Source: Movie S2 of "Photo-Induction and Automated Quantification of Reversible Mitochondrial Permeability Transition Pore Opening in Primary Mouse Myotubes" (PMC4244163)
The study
The authors image mitochondrial membrane potential in living primary mouse myotubes (multinucleated muscle cells fused in culture from satellite-cell myoblasts) and build software to detect and measure local changes in it.

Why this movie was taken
It shows the analysis software applied to one myotube, apparently untreated (the caption names no drug). The cell is loaded with TMRM (grey), a positively charged dye that accumulates in mitochondria according to their membrane potential; the imaging light also excites this photosensitive dye. Widefield fluorescence, 40x objective; recordings were routinely 600 images, one every 2 s for 20 min. After a title card, the top panel shows the myotube. The software compares each image with the preceding one; per the caption, pixels scored as depolarization (signal drop) are blue and repolarization (signal rise) green. Below, two graphs plot the number ("# flashes") and size of events against frame number; here the line colours are swapped: depolarization green, repolarization blue. No scale bar or clock.

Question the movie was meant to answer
Does the TMRM signal change locally within a myotube, and if so where, when, how often and over what area?

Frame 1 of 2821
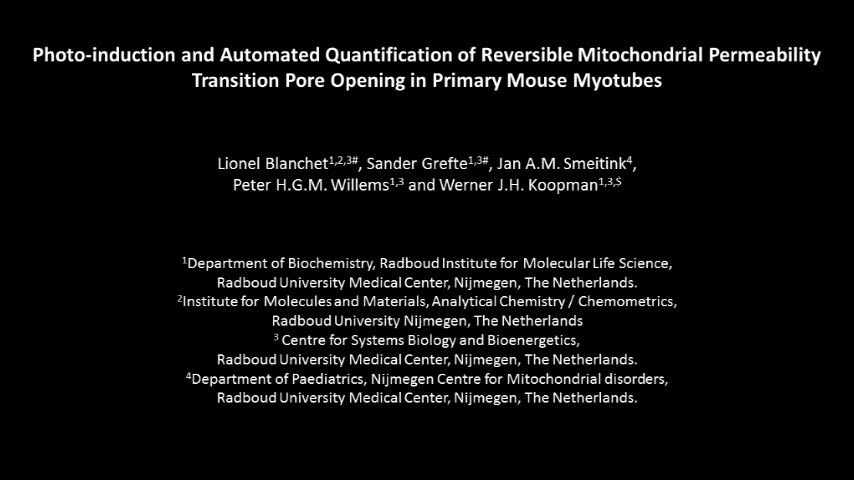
A myotube is a long, multinucleated muscle cell made when satellite-cell myoblasts fuse, and its mitochondria supply much of the ATP for ion pumping and, once it matures, contraction. In each mitochondrion the respiratory chain pumps protons out of the matrix, leaving the inside strongly negative; ATP synthase lets protons back in to make ATP. TMRM, a positively charged dye, gathers in the matrix according to that voltage, so a local signal loss should report depolarization and a recovery should report repolarization, although movement or focus drift can also change the signal in a given spot.

The experiment asks whether mitochondria lose potential together or in separate patches, and whether they regain it. Illumination is part of the test: excited TMRM can generate reactive oxygen species, which in other cells promote opening of the permeability transition pore, a large inner-membrane conductance that collapses the voltage. Brief opening can be reversible; sustained opening can swell mitochondria and lead to cell death.

The myotube's state cannot be judged yet, because this frame is only the title card. Its title names reversible, light-induced pore opening, but that is the authors' conclusion; TMRM alone will show voltage changes, not which channel causes them.

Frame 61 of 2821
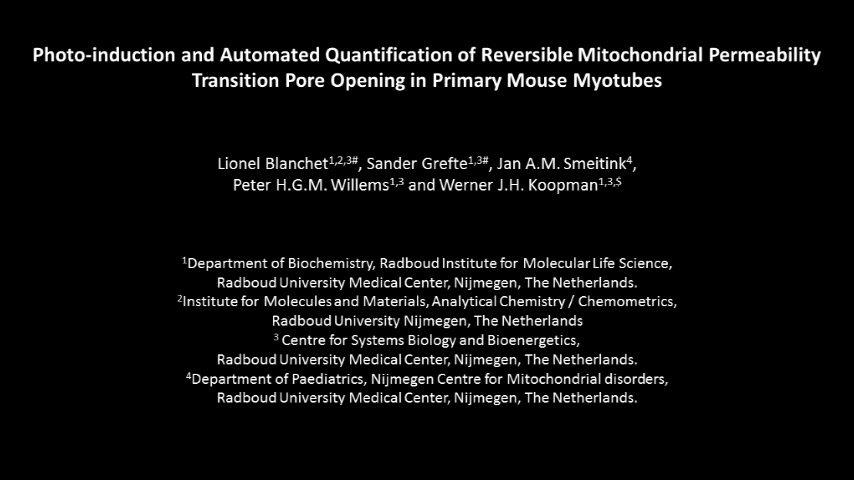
The myotube has still not appeared: the title card runs unchanged through this interval, so nothing can be said yet about its mitochondria, either their resting potential or any flashes. These frames are not a quiet baseline, because no TMRM signal was on view to stay steady, and they should not be counted as time the cell spent under the exciting light.

When the cell does appear, its first images will matter most as a reference. They should show whether the mitochondria start out evenly loaded with TMRM, as expected if they are all well polarized, or whether some regions are already dim. A region that is dim from the start could hold few mitochondria or poorly polarized ones, whereas a drop followed by recovery in the same place would point to a reversible loss of potential.

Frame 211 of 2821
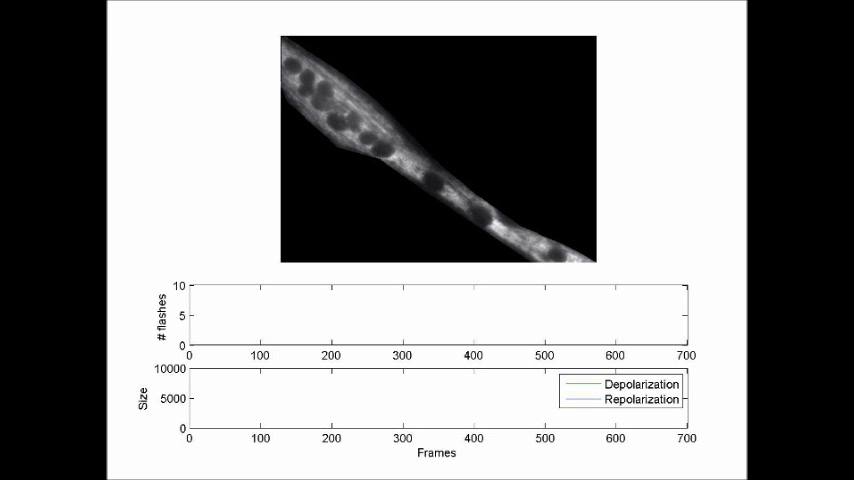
The myotube enters with its mitochondria holding a membrane potential along the whole visible length: TMRM is retained throughout the cytoplasm, and the graphs show no scored events yet. This is the reference state, probably very early in the recording.

The dark, rounded gaps are nuclei, which contain no mitochondria. About twelve share this one cytoplasm, some nine crowded together in the broad part and three spaced in single file along the narrow part, as expected after myoblast fusion. Between them TMRM forms lengthwise streaks, suggesting mitochondria aligned with the cell axis, probably along microtubules and developing myofibrils.

The signal is strongest between the nuclei of the narrow part and weaker along parts of the cell margin. In widefield, that may simply reflect cell thickness and mitochondrial density, so the dim margin need not be depolarized. One still image cannot show whether neighbouring mitochondria are electrically coupled; patches that lose and regain TMRM together would be the first clue.

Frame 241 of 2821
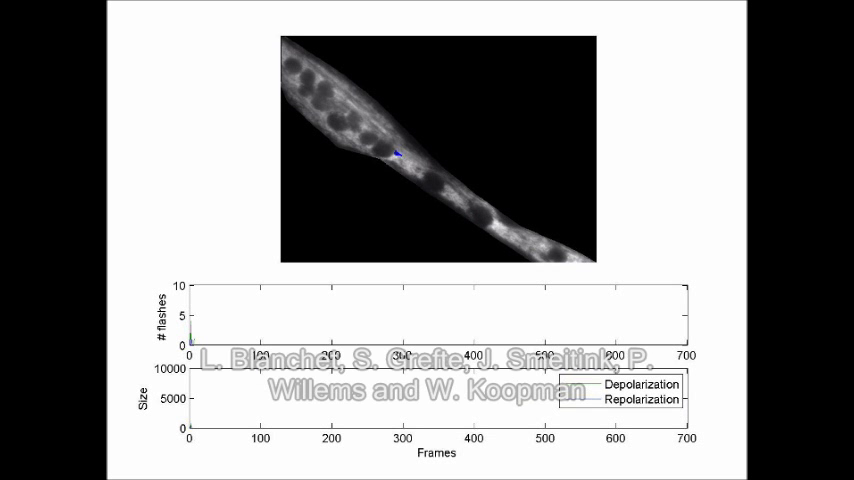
Small groups of mitochondria now change potential independently, while the rest of the myotube keeps its TMRM. Activity centres on the cytoplasm between the nuclear cluster and the first single-file nucleus and starts by the second image. In one step, mitochondria along the margin there and beside that nucleus lose signal while a neighbouring patch gains, and the loss beside the nucleus is scored again in the next. At the margin, TMRM falls by about a quarter and stays low through this interval, so this group has discharged and not yet recharged. A separate, smaller depolarization now appears beside the last clustered nucleus.

The larger patches cover up to about half the area of a nucleus, so probably many mitochondria act together, either electrically coupled or sharing a trigger such as calcium or reactive oxygen species. Gain beside loss could mean one group re-energizes as its neighbour discharges. Mitochondria sliding past each other could give the same pairing, although the adjacent nucleus does not move.

All this happens within fewer than ten images, under about 20 s. Such early onset means little light exposure was needed, or that some flashes are spontaneous; pore opening remains only one candidate.

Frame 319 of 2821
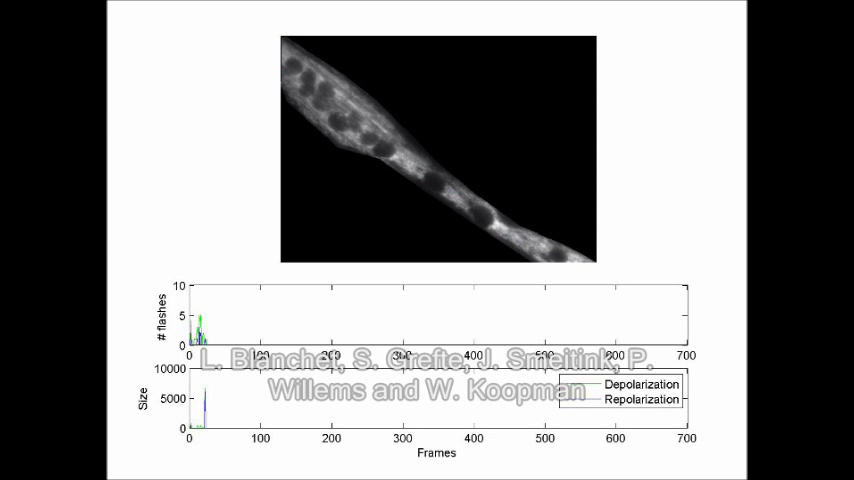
Mitochondrial groups in widely separated parts of the myotube now lose potential in turn. Depolarization is scored in elongated patches beyond the second single-file nucleus, then near the last nucleus and at the cluster's far end in the same step, and later along the margin beside the nuclear cluster. This scatter argues against one travelling wave and for local triggers, probably calcium or reactive oxygen species acting on small groups; the lengthwise patches suggest that mitochondria aligned with the cell axis fail together.

Losses outnumber gains, peaking at five in one image, yet TMRM remains throughout the cell. The marginal group that discharged at the start is still about a quarter dimmer, so a discharge can last tens of seconds. Recovery may also be too gradual for image-to-image scoring.

Near image 21, roughly 40 s at the usual rate, the size graph spikes to over 6,000, with both loss and gain at the peak. Neighbouring cells brighten by about half a percent at the same step, so this is a focus or lamp change, not many mitochondria re-energizing within 2 s.

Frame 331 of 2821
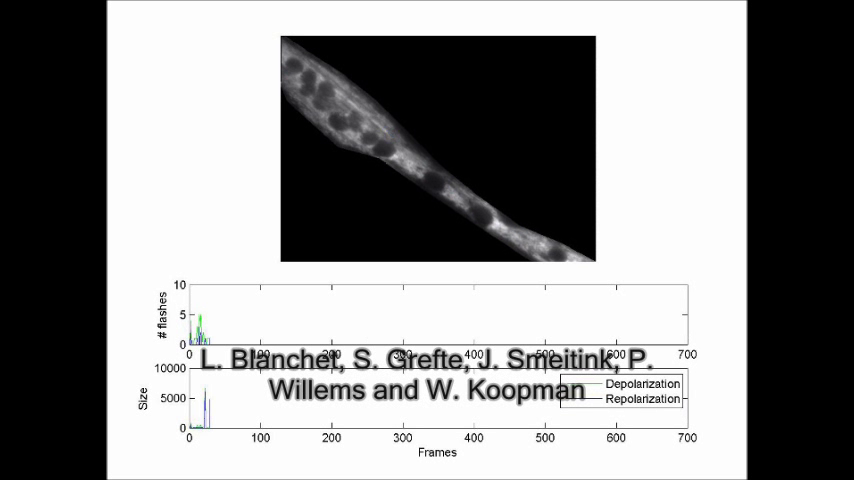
No new mitochondrial group is marked as changing potential in these few images, and TMRM keeps the same lengthwise pattern between the nuclei. Quiet scoring does not mean full charge: the marginal group between the nuclear cluster and the first single-file nucleus, which discharged at the start, still holds about a quarter less TMRM than before. The image-to-image comparison marks only the moments of loss or gain and is silent while mitochondria stay discharged. The interval covers only about three images, so it cannot show whether the groups fire in bursts.

The graphs add one repolarization event near image 28, roughly 55 s at the usual rate, with a size close to 5,000, about ten times or more the local losses. Mitochondria cannot regain a voltage they did not lose, and no dark region that large preceded it, so a small brightness or focus change crossing the threshold over much of the cell is likelier than mass re-energizing. Only the small, localized events are good evidence of mitochondrial behaviour so far.

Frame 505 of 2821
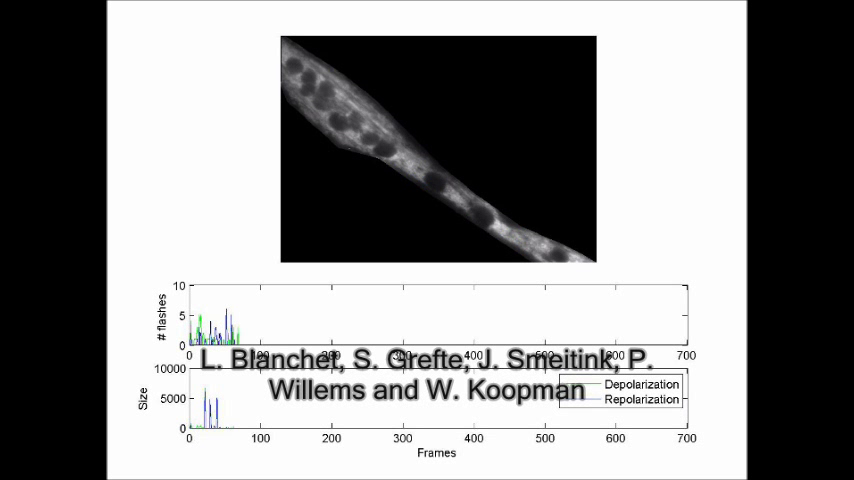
Mitochondria that discharged at the very start now recharge. Along the margin between the nuclear cluster and the first single-file nucleus, repolarization is scored in two patches over the sites of the first losses, and TMRM there climbs from about three quarters of its starting value to nearly all of it. This group therefore stayed discharged for roughly 70 s and then recovered within a few images, so its inner membrane and respiratory chain still work. Between the second single-file and last nuclei, small gains likewise fall on patches that lost signal about a minute earlier.

Other sites keep firing. Mitochondria beside the first single-file nucleus depolarize twice, roughly 30 s apart; another group loses signal twice between the second single-file and last nuclei, and one more among the clustered nuclei. A local calcium or reactive-oxygen trigger remains possible.

Repolarization counts reach about six in one image near image 51, but specks line one margin at about that step, so part of this peak is probably a small shift or focus change. A third size jump of about 5,000, near image 38, coincides with brightening of neighbouring cells and is not mitochondrial.

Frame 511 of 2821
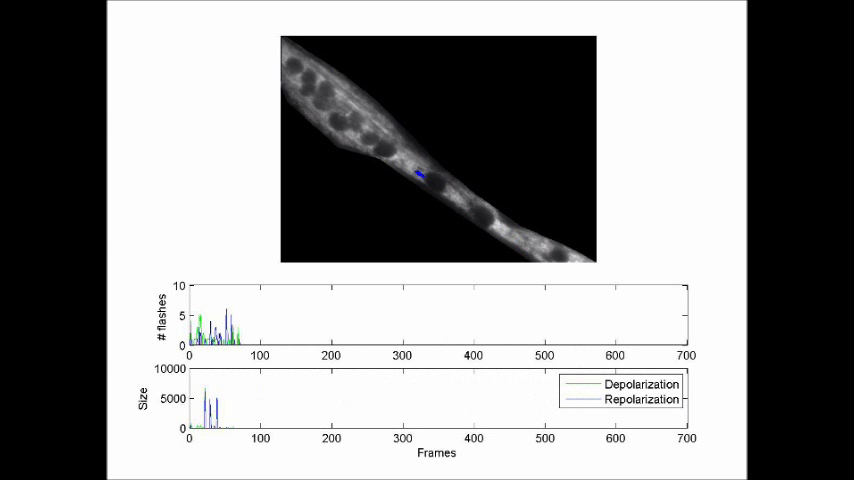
Mitochondria beside the first single-file nucleus lose potential again, while those in the rest of the myotube hold theirs. The software scores depolarization in one patch, smaller than the nucleus and on its cluster-facing side, where earlier losses were scored. TMRM in the patch falls by about a sixth within a single step, so the discharge is abrupt. Repeated firing here suggests a persistently sensitive neighbourhood, perhaps with locally high calcium or reactive oxygen species, although the same organelles need not be involved each time.

The patch borders a small dim spot that has been there since the cell first appeared. If that spot holds discharged mitochondria, depolarization may have spread to their neighbours, but it could equally be a gap with few mitochondria, whose slight movement would also register as loss. The adjacent nucleus stays in place, which makes movement less likely. No recovery is scored yet, so reversibility is untested for this event.

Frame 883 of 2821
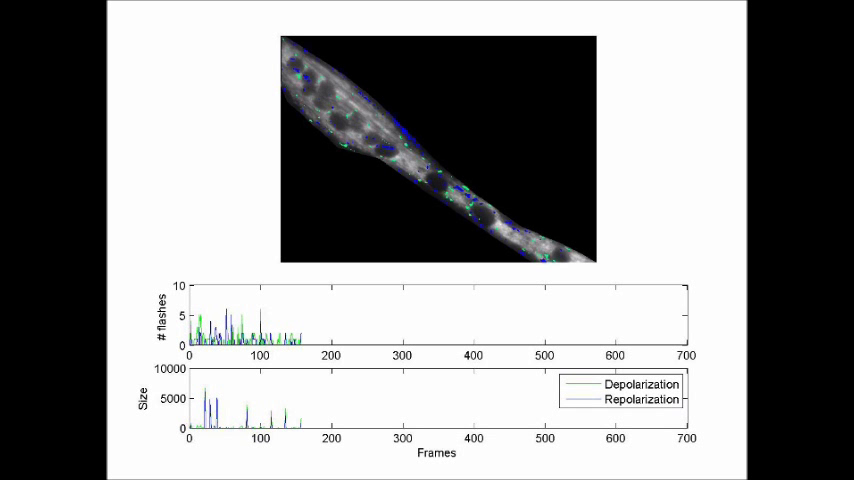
Two mitochondrial groups complete a full cycle of discharge and recharge. The patch beside the first single-file nucleus stays dim for about 40 s after its loss, dips once more and then regains its TMRM, with repolarization scored on the same spot. A group among the clustered nuclei begins losing signal at almost the same time, falls by about a quarter in two steps and is scored recharging about a minute after its loss began. Loss within a few images, tens of seconds held low, then recovery over about 10 to 25 s fits a conductance that opens and closes again, although TMRM cannot name it.

The marks now scattered along the whole cell are different. Losses line one margin and gains appear elsewhere at once, with a loss over the last clustered nucleus, which contains no mitochondria. Neighbouring cells brighten by about the same small amount at this step, so a focus change is likelier than a twitch of this myotube. An earlier, sparser speckle along the same margin, near image 99, probably has a similar cause and inflates that step's event count.

The dim spot beside the first single-file nucleus persists, favouring a mitochondria-poor gap or sustained loss over a brief flash.

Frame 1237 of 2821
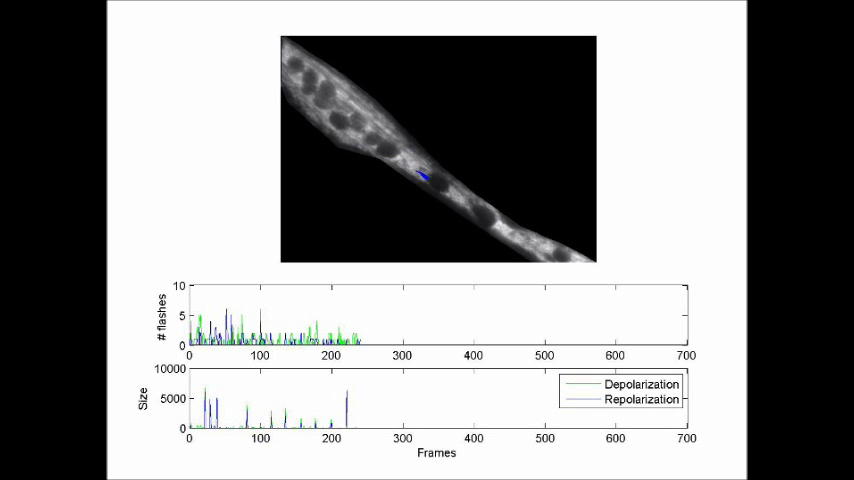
Mitochondria beside the first single-file nucleus lose a little potential again, about eight minutes into the recording at the usual rate, while the rest of the myotube keeps its TMRM. The patch lies on the cluster-facing side, next to the persistent dim spot, in a neighbourhood last scored about two minutes earlier. Renewed loss implies that mitochondria here still held, or had regained, potential.

Fewer groups fire than in the first minutes, but the larger ones still reverse. Mitochondria on the cluster-facing side of the second single-file nucleus discharge in a long patch, and repolarization is scored on the same spot within about 20 s. A group at the cluster's far end dims and returns in about a minute. Just beyond the second single-file nucleus, another loses more than a tenth of its TMRM, stays low for about 40 s and recovers only partly.

The cell-wide scatter recurs in nearly the same pattern, again with losses over the last clustered nucleus. Size spikes repeat roughly every 20 images, or 40 s, and neighbouring cells brighten with each, so periodic focus correction is likelier than rhythmic contraction of this cell.

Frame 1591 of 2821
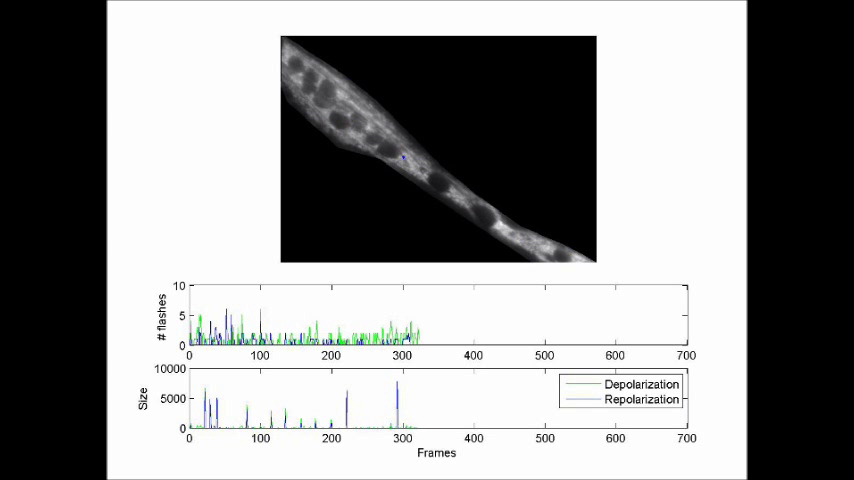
Mitochondria between the first two single-file nuclei pass through the deepest reversible discharge so far. Beside the second of these nuclei, a group first loses a little TMRM, then within about 10 s collapses to roughly 60% of its earlier level. It stays there for about 35 s and recharges over about 15 s, with repolarization scored on the same spot until most of the signal is back. Stepwise loss, a flat floor and quicker recovery suggest many coupled mitochondria held open by one process and then released together; slow drift would not return the signal so completely.

Smaller groups discharge among the clustered nuclei and beside the first single-file nucleus, and now a tiny one just beyond the last clustered nucleus. Losses outnumber gains, reaching about four per image near images 283 and 312.

The movie's display is progressively brightened, so it hides a slow fall. In the unprocessed recording this myotube has lost about a sixth of its TMRM signal by now, smoothly and about as much as its neighbours. That pattern fits dye bleaching better than a general collapse of potential, though a slow, shared depolarization is not excluded.

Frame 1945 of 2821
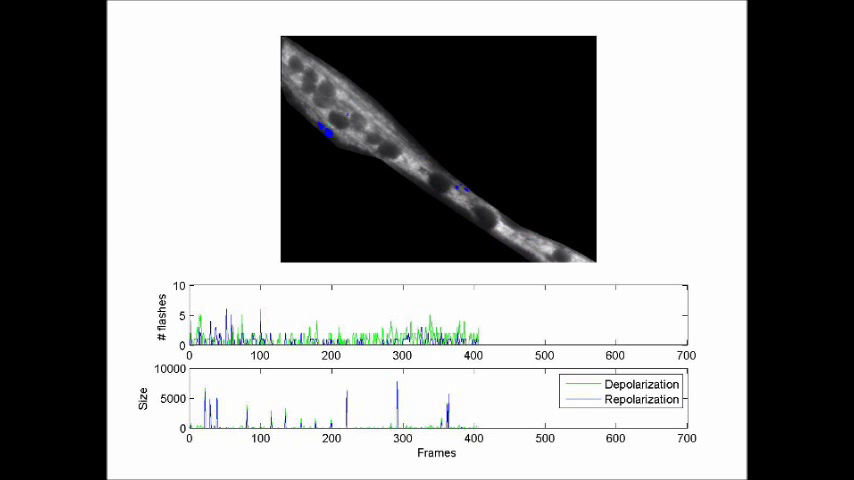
Mitochondrial groups are depolarizing more often, about 13.5 minutes into imaging at the usual rate. Loss counts peak near five around image 338 and reach about four again after image 380. Accumulating light and reactive oxygen stress could explain the rise, but so could noisier scoring as the dye fades.

The largest local event lies between the second single-file nucleus and the last. A long, thin group aligned with the cell axis loses about a fifth of its TMRM and stays low for about 30 s. Repolarization is then scored along nearly the same strip, and the signal recovers. Its neighbour nearer the last nucleus discharges while the first is still low and recharges soon after it. This overlap suggests that adjacent groups influence each other or share a trigger without being fully coupled.

Mitochondria between the first two single-file nuclei are scored losing signal repeatedly in overlapping patches, and TMRM there sinks gradually without a clear return. Now a larger group depolarizes along the margin beside the nuclear cluster, losing about a quarter. No matching gains appear on the opposite margin, so a whole-cell shift is unlikely.

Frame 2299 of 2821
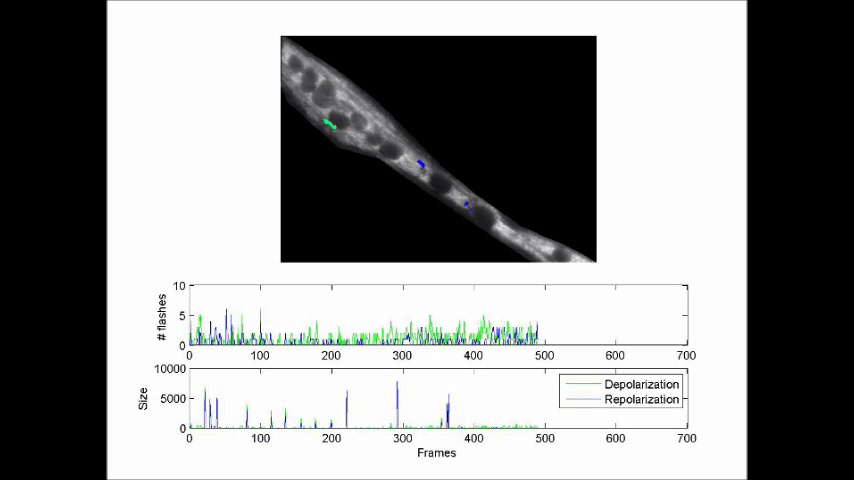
Mitochondria in several parts of the myotube recharge in the same few images. Gains are scored together beside the nuclear cluster, between the first two single-file nuclei and beyond the second, at or near sites that lost signal less than a minute before. Beside one clustered nucleus, another group then drops by about a quarter to a third, stays low for about 25 s and regains its TMRM, scored on the same patch roughly 30 s after its loss. If these are the same organelles, they kept an intact inner membrane and a working respiratory chain. Brief pore opening would fit, but TMRM cannot identify the conductance.

Mitochondria on the cluster-facing side of the second single-file nucleus behave differently. They lose signal in almost the same patch five times, the gaps shortening from about 40 s to about 12 s, with partial returns between and small gains alongside. Repeated partial discharge fits flickering, but the paired gains mean that moving mitochondria could contribute. Repeated losses also occur near the dim spot beside the first single-file nucleus.

Losses peak near five around image 414, then gains become more frequent, reaching about three per image. No cell-wide size spike occurs here, so these gains are local.

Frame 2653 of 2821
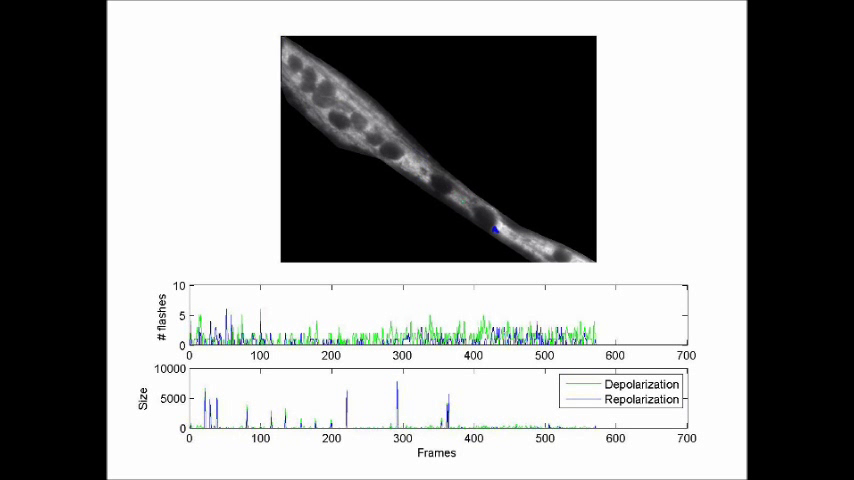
Mitochondria between the first two single-file nuclei go through the strongest local changes of this stretch, ending about 19 minutes in at the usual rate. Beside the second nucleus, a group that has been flickering discharges over a large patch flanked by gains, stays low for about 20 s and recharges, with repolarization scored on its edge. The flanking gains suggest that mitochondria may also shift sideways at that step.

Later the middle of the same cytoplasm loses about a quarter of its TMRM, in losses scored over about 10 s, which leaves it dim and mottled. Repolarization is now scored there, so recovery is just beginning. The dimness is therefore at least partly a recent discharge, not simply thin cytoplasm.

Elsewhere, a group among the clustered nuclei loses about a sixth of its TMRM and recovers within about a minute. Just beyond the second single-file nucleus, mitochondria are scored losing signal again about 15 s after a smaller loss; TMRM there had risen after still earlier losses, so this group recharges without always being marked. Loss counts reach about four again as gains thin out. Strong TMRM beyond that nucleus argues against cell-wide collapse.

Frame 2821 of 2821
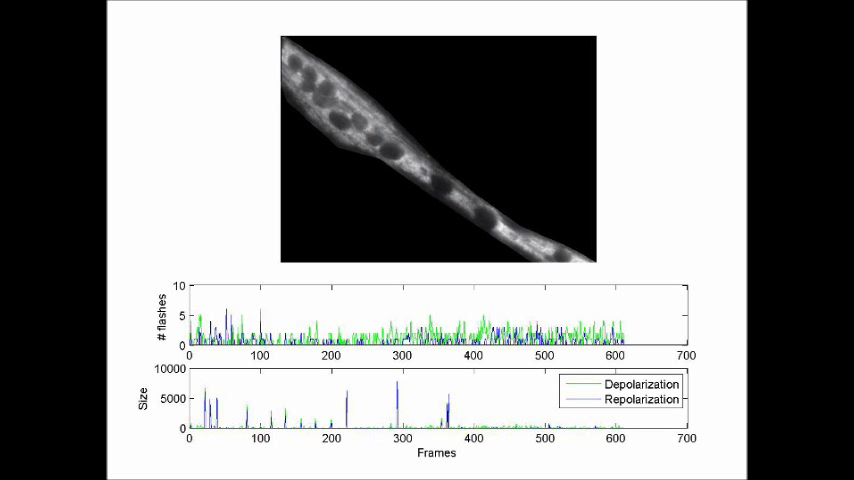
Mitochondrial groups keep losing and regaining potential to the end, about 20 minutes in at the usual rate. Between the first two single-file nuclei, the middle of the cytoplasm recharges over about 30 s and returns to its earlier level, and a small patch there is scored repolarizing. Mitochondria nearer the first of these nuclei regain only a little, so recovery in this neighbourhood is still incomplete. Just beyond the second single-file nucleus, a group drops by about a quarter, stays low for about 30 s and then recovers.

About six images after the small gain, two elongated groups depolarize in the same step, one beside the clustered nuclei and one along the margin leading to the first single-file nucleus. Their lengthwise shape fits coupled, axially aligned mitochondria with a shared trigger. Each loss is only about 5%, so a slight sideways shift remains possible.

The myotube still holds TMRM along its length. In the unprocessed recording its signal has fallen smoothly by about 29%, no more than in neighbouring myotubes, as bleaching would do. Local changes recur and mostly reverse, with no general collapse. Showing that light and pore opening cause them would need lower-light and pore-inhibitor comparisons.

